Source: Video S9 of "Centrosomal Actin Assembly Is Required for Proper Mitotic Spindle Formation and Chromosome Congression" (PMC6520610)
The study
The authors examine actin filaments in dividing mammalian somatic cells, and use inhibitors of actin nucleators to test whether actin has a role in mitosis alongside microtubules.

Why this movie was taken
It is part of the inhibitor experiments. A live NIH 3T3 mouse fibroblast, treated with CK-666 (a small-molecule inhibitor of the Arp2/3 complex, which nucleates branched actin), is filmed by confocal microscopy during mitotic entry. Red is stably expressed mCherry-β-tubulin (microtubules); magenta is SiR-DNA (DNA, chromosomes). Actin is not shown. Single panel, with no untreated cell alongside. The printed clock is min:s and runs from 00:00 to 27:54 over 151 frames, on average about 11 s apart. The caption does not say whether 00:00 is the moment of drug addition. Scale bar 5 µm.

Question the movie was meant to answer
With the Arp2/3 complex inhibited, where are microtubules seen over time, and how are the chromosomes arranged?

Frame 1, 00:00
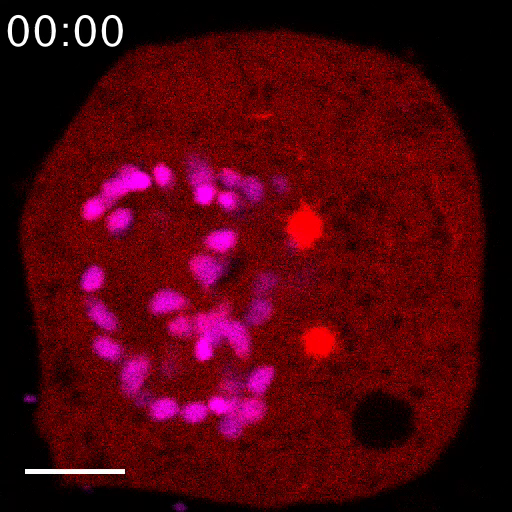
This mouse fibroblast is entering mitosis and must turn a nucleus full of condensed chromosomes into a bipolar spindle with a metaphase plate. Normally the two centrosomes nucleate astral microtubules and move apart. Once the nuclear envelope opens, their microtubules capture kinetochores, and motors and polymer dynamics bring the chromosomes to the equator. CK-666 holds the Arp2/3 complex inactive, so the test is whether microtubules reach and organise the chromosomes normally without new branched actin. Actin itself is not shown, and there is no untreated cell for comparison.

The cell is at the prophase–prometaphase boundary. SiR-DNA marks compact, separate chromosomes, many still lining the outline of the former nucleus, where they are typically tethered to the envelope in prophase. mCherry-tubulin is about as bright between them as in the cytoplasm; since intact nuclei exclude tubulin dimers, the envelope has probably just become permeable. Tubulin is concentrated at two centrosomes, both on the same side of the chromosomes and only about 6 µm apart, so the poles do not yet flank the DNA. Apart from a few short streaks, the remaining tubulin looks diffuse, consistent with a dismantled interphase array, and no microtubule fibres are resolved among the chromosomes.

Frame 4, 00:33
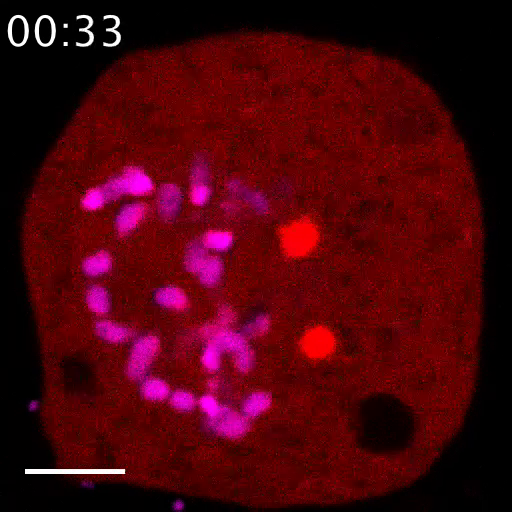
The chromosomes are still moving as a group, not individually toward the poles. Those at the outer rim, opposite the centrosomes, shift by about 1 µm one way, while those nearest the lower centrosome shift the opposite way. The lower part of the set therefore turns by roughly 10°, and its lower outer rim also edges inward; the upper rim lags. Shared motion like this suggests the chromosomes remain linked, probably through envelope or lamina remnants, and are being turned by forces on that shell. It is slower than the rapid poleward glides of newly captured kinetochores in other cells.

Tubulin remains concentrated at the two centrosomes, with no fibres resolved among the chromosomes. The upper centrosome drifts toward the other, narrowing their separation from about 5.8 to 5.3 µm, so the poles are not spreading apart yet. Thirty seconds is too short to blame Arp2/3 inhibition, and microtubules too fine or out of this plane could already be pulling.

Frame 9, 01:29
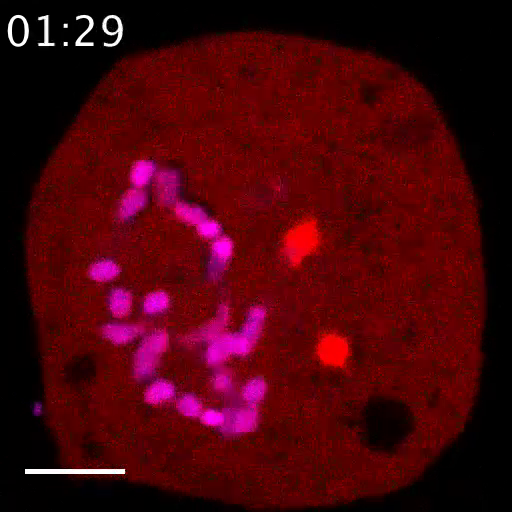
The chromosomes are beginning to move relative to one another, so the remnants that made the set turn together are probably loosening or deforming. One outer-rim chromosome drifts inward while a neighbour inside the set drifts outward, steadily closing the gap between them from about 3.6 to 1.8 µm. These slow, opposing shifts do not look like direct poleward transport. The chromosomes still surround clear, tubulin-containing space, with no metaphase plate.

Several chromosomes along the upper rim drop out of view within about 11 s, while others on the centrosome-facing side line up as an arc. Such an abrupt, joint loss is more likely a change in focal depth or tilt of the set than individual transport.

The lower centrosome moves about 0.7 µm away from the DNA, and pole separation recovers to about 5.6 µm, so the earlier approach was not sustained. Tubulin forms only short projections at the centrosomes, and no fibres clearly reach the chromosomes. Without a control, this cannot be assigned to Arp2/3 inhibition.

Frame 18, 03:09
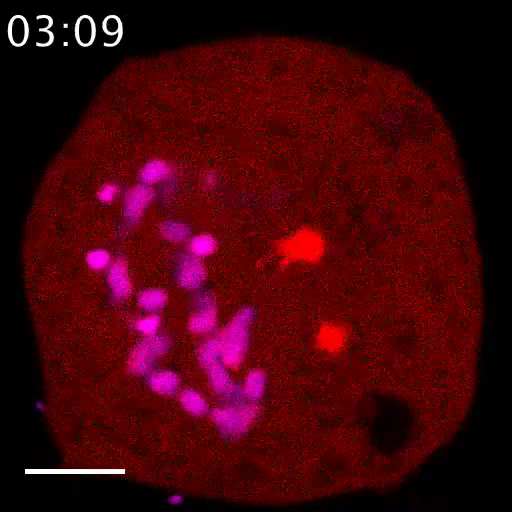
The upper centrosome is beginning to send microtubules toward the chromosomes. From about 02:36 its tubulin mass broadens and stretches to that side, and by 03:09 short streaks reach 1-1.5 µm beyond it, still some 2 µm short of the nearest resolved chromosome. Finer or out-of-plane microtubules may already reach further.

The chromosomes facing this centrosome move away from it, by roughly 1 µm and mostly after 02:13, while the outer rim shifts much less. The set therefore narrows toward two rows, with the tubulin-filled space between them shrinking. Growing microtubules pushing on chromosome arms could do this, as could collapse of the nuclear remnants; in other cells, contraction of actomyosin on those remnants also gathers chromosomes at this stage. Changing focus or tilt may add to the narrowing.

The poles close to about 4.8 µm in this plane, so they are still not separating. The lower centrosome looks smaller and dimmer, perhaps because it is leaving focus, which would hide some of the true distance.

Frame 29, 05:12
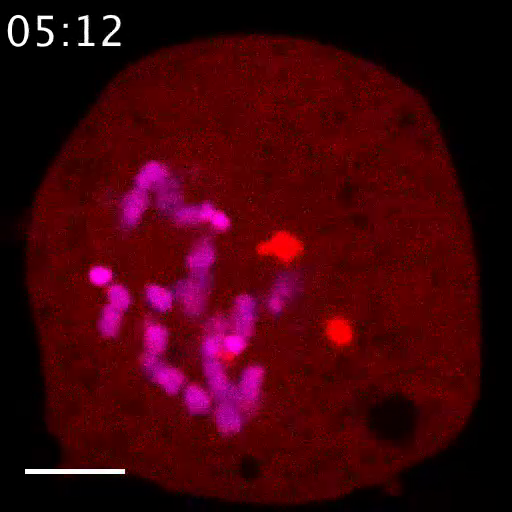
The upper centrosome and nearby chromosomes are beginning to close on each other, probably as its microtubules reach DNA. This centrosome moves about 1 µm toward the set and keeps pointing tubulin projections at it, while the bright chromosome facing it shifts about 1.5 µm, partly poleward, cutting their separation from roughly 5 to 3.5 µm. This reverses the earlier retreat. The pace, under 1 µm/min, is far below the fast poleward glides known from other cells, and no fibre visibly bridges the gap.

Another chromosome appears from about 03:32 and sharpens within 2-3 µm of that centrosome. It may have been drawn poleward, but more probably it came partly from another focal plane.

Chromosomes along the outer rim also slide apart, showing further loss of shared linkage. A small tubulin patch among the lower chromosomes, faintly present already at 03:09, is clear by 05:12. It could be microtubules nucleated near chromosomes, or a bundle crossing the plane.

The poles, now about 5 µm apart, still lie on one side, with no bipolar spindle.

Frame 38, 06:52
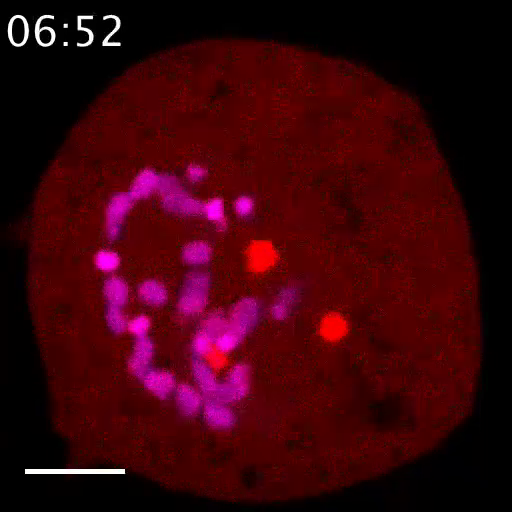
The upper centrosome is moving into the open side of the chromosome arc, but spindle poles are still not separating. It advances about 1.1 µm, roughly half of that between 06:41 and 06:52, while the poles stay about 5 µm apart. The nearest upper-row chromosome stops approaching and shifts slightly away, so the mutual closing seen earlier has not continued.

Chromosomes now form a more continuous curve around a fibre-free centre. DNA overlaps this centrosome from 05:34 to 06:19 and is gone by 06:41, as two small chromosomes appear beyond the upper row. A chromosome may have visited the pole, but movement through the focal plane is likelier, since the centrosome's tubulin also dims and recovers.

The lower tubulin patch persists and now abuts two bright chromosome ends. In mouse cells, AT-rich pericentromeric DNA usually stains brightly, so these may be centromeres with attached or locally nucleated microtubules. Without a control, the one-sided layout cannot be attributed to CK-666.

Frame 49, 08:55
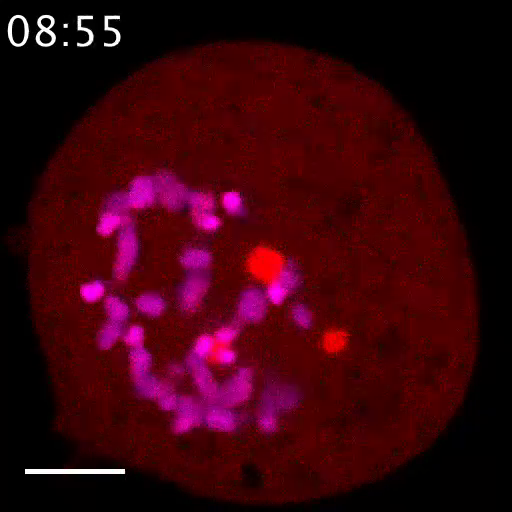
The upper spindle pole has come close to a chromosome and may have captured it. Between 06:52 and 07:15 this centrosome moves about 1 µm, halving its distance from the chromosome's bright end from about 2.9 to 1.4-1.6 µm, while the chromosome itself hardly moves. The lower centrosome jumps about 0.5 µm the same way in the last 11 s of this, so much of the approach is a shift of the centrosome pair, through movement of the cytoplasm or of forces acting on both, and not a pull along one new attachment. Afterwards the pole drifts partway back, the chromosome follows in part, and their spacing stays near 1.2-1.4 µm. That shared motion is the better hint of a microtubule link, although no fibre is resolved. The bright end, likely pericentromeric, faces the pole, as expected for kinetochore capture.

The separate tubulin patch now lies among three bright chromosome ends instead of two, strengthening the idea that it gathers centromeres; a small additional microtubule-organising centre is also possible.

On the outer rim, one chromosome shifts about 1.6 µm, first outward and then along the rim, so motion remains uncoordinated. DNA appearing gradually near the lower centrosome and at the arc's lower end probably entered focus. The poles stay about 5 µm apart, without a bipolar spindle or metaphase plate.

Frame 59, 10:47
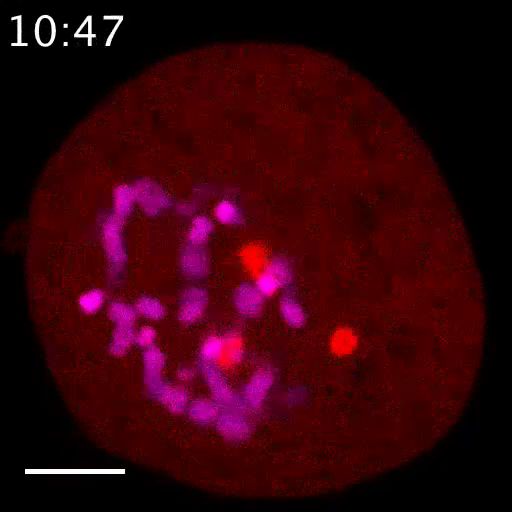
The upper spindle pole now appears physically linked to its captured chromosome. Pole and bright chromosome end move about 0.6-0.7 µm together and stay about 1.3 µm apart, while the upper-row chromosome next to them takes a different direction, so drift of the whole set does not easily explain it. From 10:24 the pole's tubulin tapers toward that bright end, the first visible hint of a fibre, although individual microtubules are unresolved.

That upper-row neighbour and the pole close by about 1 µm, to just under 3 µm, possibly the start of another capture.

The poles hold at about 5.3 µm until 10:24, then reach about 6.1 µm by 10:47, their widest yet, mostly because the lower centrosome moves away. Motors sliding antiparallel microtubules or pulling on asters could do this, but one step may not last.

The separate tubulin patch, smaller at 08:55, brightens again and is fullest around 10:24, while bright chromosome ends rearrange around it. This fits microtubule assembly at centromeres or an extra organising centre, but focus is also shifting: the lower centrosome almost disappears at 09:29 and is back within about 20 s, far too fast for losing and rebuilding its microtubules. Changes in tubulin amount at one focus are therefore weak evidence by themselves. Still no metaphase plate forms, and without a control the delay cannot be assigned to CK-666.

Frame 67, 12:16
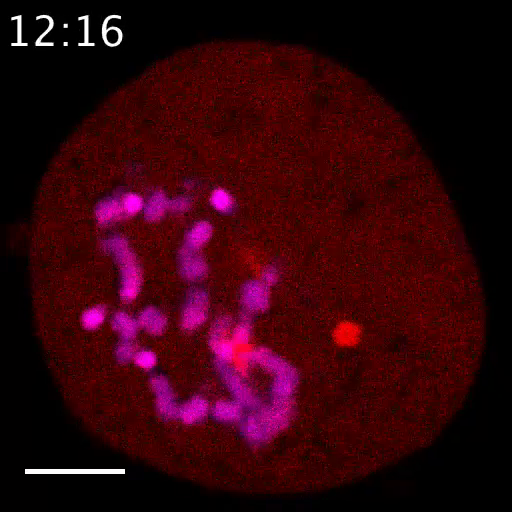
The separate tubulin patch now behaves like a third microtubule-organising focus, gathering chromosomes while the spindle stays unbipolar. A chromosome from the lower arc swings toward it and joins by about 11:20. By 12:16 several bright ends, probably pericentromeric, crowd around the patch with arms trailing away, as expected when kinetochores are drawn to microtubule minus ends. It could be an extra centrosome, an acentrosomal cluster or microtubules assembled at the centromeres; tubulin alone cannot distinguish them.

The upper pole probably leaves the imaged plane after 11:31. Its compact signal collapses within about 20 s and a broad, dim haze takes its place, as an out-of-focus centrosome would look, so this need not mean microtubule loss. At 11:43 the fading signal narrows to a cone ending on the captured chromosome's bright end, which fits a fibre joining the two. The bright end dims soon after, but local tilt could do that and it adds little. The poles remain about 6 µm apart in this plane, so the wider spacing has held and the true distance may be greater.

The possible second capture is not supported: that upper-row chromosome moves back to about 3.2 µm from the pole. One rim chromosome slides inward by over 1 µm, but no metaphase plate forms.

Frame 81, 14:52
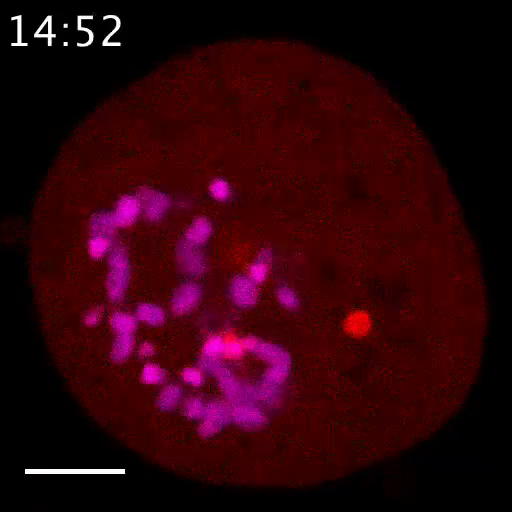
The cell still has not gathered its chromosomes between two poles, and the third microtubule-organising focus remains a competing attractor. Its bright chromosome ends tighten into a short row against the tubulin, while arms loop away on the outer side. The tubulin itself shrinks, clearly by 14:30, perhaps because polymer is now concentrated at attached kinetochores, or because part of the focus tilts out of plane, as the chromosome above it fades too.

The upper pole's haze and its captured chromosome shift another 0.6 µm together, supporting their link. The chromosome's bright end comes back into focus while the pole stays a dim haze, so the pole now probably lies above or below the plane of its chromosome.

The poles reach roughly 6.8 µm apart, continuing a slow, uneven separation. From 13:34 a chromosome appears nearly midway between them and sharpens by 14:30. It could be an early bioriented chromosome, but it probably entered from another focal plane, and no fibres are resolved. Elsewhere, rim and lower-arc chromosomes separate further without forming a plate.

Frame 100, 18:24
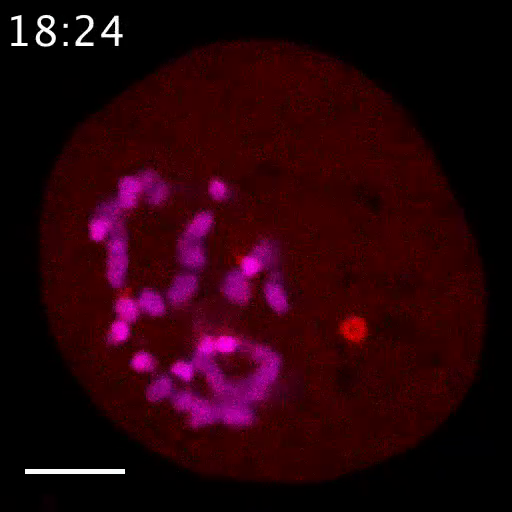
The captured chromosome keeps microtubules at its bright end, while the third microtubule focus fades from this plane. From about 15:59 a small tubulin spot abuts that end, with the upper pole's faint haze beside it. This is firmer evidence for attachment, and the spot is more probably the chromosome end of a kinetochore fibre than the pole itself, which seems to lie out of plane.

Tubulin at the third focus slips to the inner edge of the bright ends, then nearly disappears between about 16:55 and 18:24, leaving faint haze. The ends stay grouped and the lower centrosome meanwhile shines more strongly, so a shift in focus or tilt is likelier than disassembly, though single-plane images cannot exclude real loss. A new tubulin spot touches an outer-rim chromosome by 18:24, perhaps another attachment or a passing bundle.

Outer-rim and lower-arc chromosomes shift together by 0.5-0.9 µm around the arc, suggesting shared force or a small turn of the whole set. The distance from the upper spot to the lower centrosome holds near 6.8 µm; with the pole out of plane, this says little about true pole separation. The chromosome between them shifts away from the lower pole, weakening the biorientation idea. That pole still has no visible chromosome attachment, and no plate forms.

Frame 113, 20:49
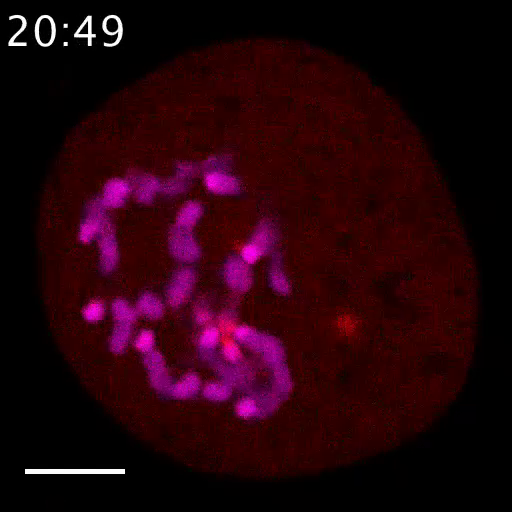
The third microtubule focus comes back into view with its chromosomes still gathered on it. Tubulin reappears at the bright ends from 18:47, then spreads between them. By 20:05 it forms short arms among about four ends, with chromosome arms trailing outward. This rosette fits kinetochores gathered around focused minus ends, though an extra centrosome and an acentrosomal cluster remain possible; in other cells a rosette of this kind is a usual early-prometaphase stage (PMC5832872). New assembly need not be the reason it returns: as the third focus brightens, the lower centrosome loses most of its signal by 20:16, and several chromosomes appear, vanish or rearrange between 19:42 and 20:05. Such an exchange is what a shift in focus or tilt would produce.

The upper tubulin spot and its captured chromosome move about 0.7 µm together, but neighbouring chromosomes move similarly, so this adds little evidence for their link. The rim tubulin spot fades by 19:42, making a lasting attachment there less likely. The upper spot and lower centrosome stay about 6.7 µm apart. With chromosomes still in an arc beside them, no metaphase plate forms, and without a control CK-666 cannot be blamed.

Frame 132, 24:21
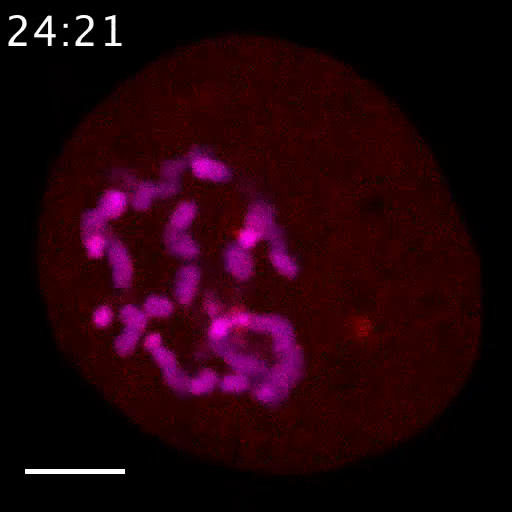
The chromosomes are turning as a connected set instead of forming a plate. The top of the arc, the outer rim and the lower arc move in one rotational sense, by roughly 8-10° in all. This is opposite to the smaller joint shift around the arc at 18:24, so the set rocks back and forth and is not driven steadily one way. The upper tubulin spot and third focus broadly follow, consistent with these sharing attachments with the chromosomes. The lower centrosome instead moves about 0.8 µm away from the DNA, so it is probably not firmly coupled to it. Cytoplasmic texture on the centrosome side moves much less than such a turn would require, so rotation of the whole cell is an unlikely cause.

The separation between upper spot and lower centrosome holds near 6.7 µm until 21:56, then reaches about 7.8 µm, partly through this turning. Motor-driven pole separation remains possible, but both still lie on one side.

The third focus is fullest around 21:23-21:56, ringed by bright ends, then shrinks to haze between two of them. A DNA strand from the captured chromosome reaches it then and fades by 23:15 as neighbouring chromosomes return, so focal change probably explains much of this. Without a control, CK-666 cannot be blamed.

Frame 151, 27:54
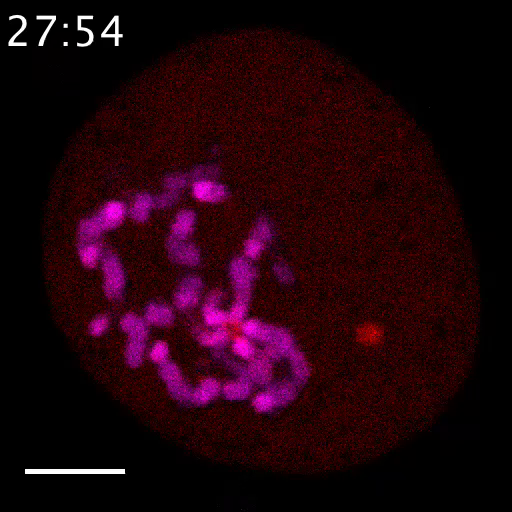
The third microtubule focus remains the cell's main visible chromosome-gathering site. Its tubulin returns by about 25:00, nearly vanishes again around 26:36, and ends as a small star with about five bright, probably pericentromeric ends around it and arms pointing away, as expected if kinetochores are held toward focused minus ends. This layout, including the DNA strand reaching the star from the captured chromosome, closely repeats that of 21:56, turned by about 10°. One stable rosette coming in and out of focus therefore explains it better than repeated rebuilding or a newly added attachment.

The upper tubulin spot disappears by 26:02 while its chromosome's bright end remains, so the fibre there has been lost or has left the plane. The lower centrosome brightens and compacts, probably coming into focus, but still has no chromosome beside it. It and the star end about 7 µm apart.

After 28 minutes, the chromosomes remain an open arc plus a rosette, with no bipolar spindle or plate. In two companion cells filmed apparently without inhibitor, asters joined into a bipolar spindle within about 4-7 min of early mitosis, so spindle assembly here looks impaired. It fits a contribution from Arp2/3, but one treated cell cannot exclude off-target drug effects, imaging stress or an abnormal centrosome number.

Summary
To divide, this fibroblast must place its chromosomes between two microtubule-organising poles. Centrosomes normally separate, and their microtubules capture kinetochores and bring chromosomes to a metaphase plate. With CK-666 present, the cell started this process but did not complete it on film. At 00:00 condensed chromosomes lined the former nucleus, with two tubulin-rich centrosomes on one side. They first shifted as a group, then loosened from one another by 01:29. The upper centrosome extended short microtubule streaks by 03:09 and moved up to a chromosome it probably captured by 10:47. It then left the plane after 11:31; a small spot at the chromosome, probably a fibre end, lasted until about 26:02. A tubulin patch among the lower chromosomes, clear from 05:12, became a third focus. It came and went, largely with focus, and ended as a small star ringed by bright, probably pericentromeric chromosome ends, much as at 21:56. The lower centrosome showed no visible chromosome attachment. At 27:54 the chromosomes formed an open arc plus a rosette, with no bipolar spindle or plate.

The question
The movie answers this partly. In the imaged plane, microtubules stay concentrated at two compact centrosomes (00:00, 03:09), then also at a third focus among the chromosomes (10:47). By 27:54 the lower centrosome and the star remain, and no tubulin is seen at the upper site. Most chromosomes have no resolved fibre. Chromosomes keep a ring or arc arrangement; some cluster around the third focus, but none form a metaphase plate (18:24, 27:54). In two companion cells filmed apparently without inhibitor, long asters became a bipolar spindle within about 4-7 minutes. The positions are clear, but single-plane imaging with drifting focus can miss fibres and poles, and diffuse tubulin signal falls to about 40% of its start, consistent with bleaching, which hides weak ones. This fits Arp2/3 supporting spindle assembly, but one treated cell cannot establish it.

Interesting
1. The third focus gathers chromosome ends (10:47, 27:54). It could be an extra centrosome, an acentrosomal pole or microtubules assembled at kinetochores. I am fairly confident it organises chromosomes, because the same rosette reappears after fading, but unsure what it is. Staining centrin, pericentrin and kinetochores, with full z-stacks, would tell, as would its frequency in untreated cells.

2. The two centrosomes behave unequally: the upper moves among chromosomes while the lower stays outside, compact, with no visible aster. They may differ in maturation, or simply in distance from the chromosomes. Confidence is low because focus varies. EB3 comet counts and γ-tubulin levels at each centrosome, in three dimensions, could test this.

3. The cell's angular outline becomes rounder by 10:47, and its area in this plane falls by about 13% by then and 23% by the end, while its chromosomes stay unaligned. Mitotic rounding may therefore need less Arp2/3 activity than spindle assembly; in other cells, Ect2 and RhoA drive it (PMC3763371), and in a fly epithelium cortical actin switches from Arp2/3 to the formin Diaphanous at mitotic entry (PMC4359025). I am confident about the rounding and unsure of the cause. Comparing CK-666, its inactive analogue CK-689, a formin inhibitor and Arp2/3 depletion would test it, with cell height and branched actin measured.

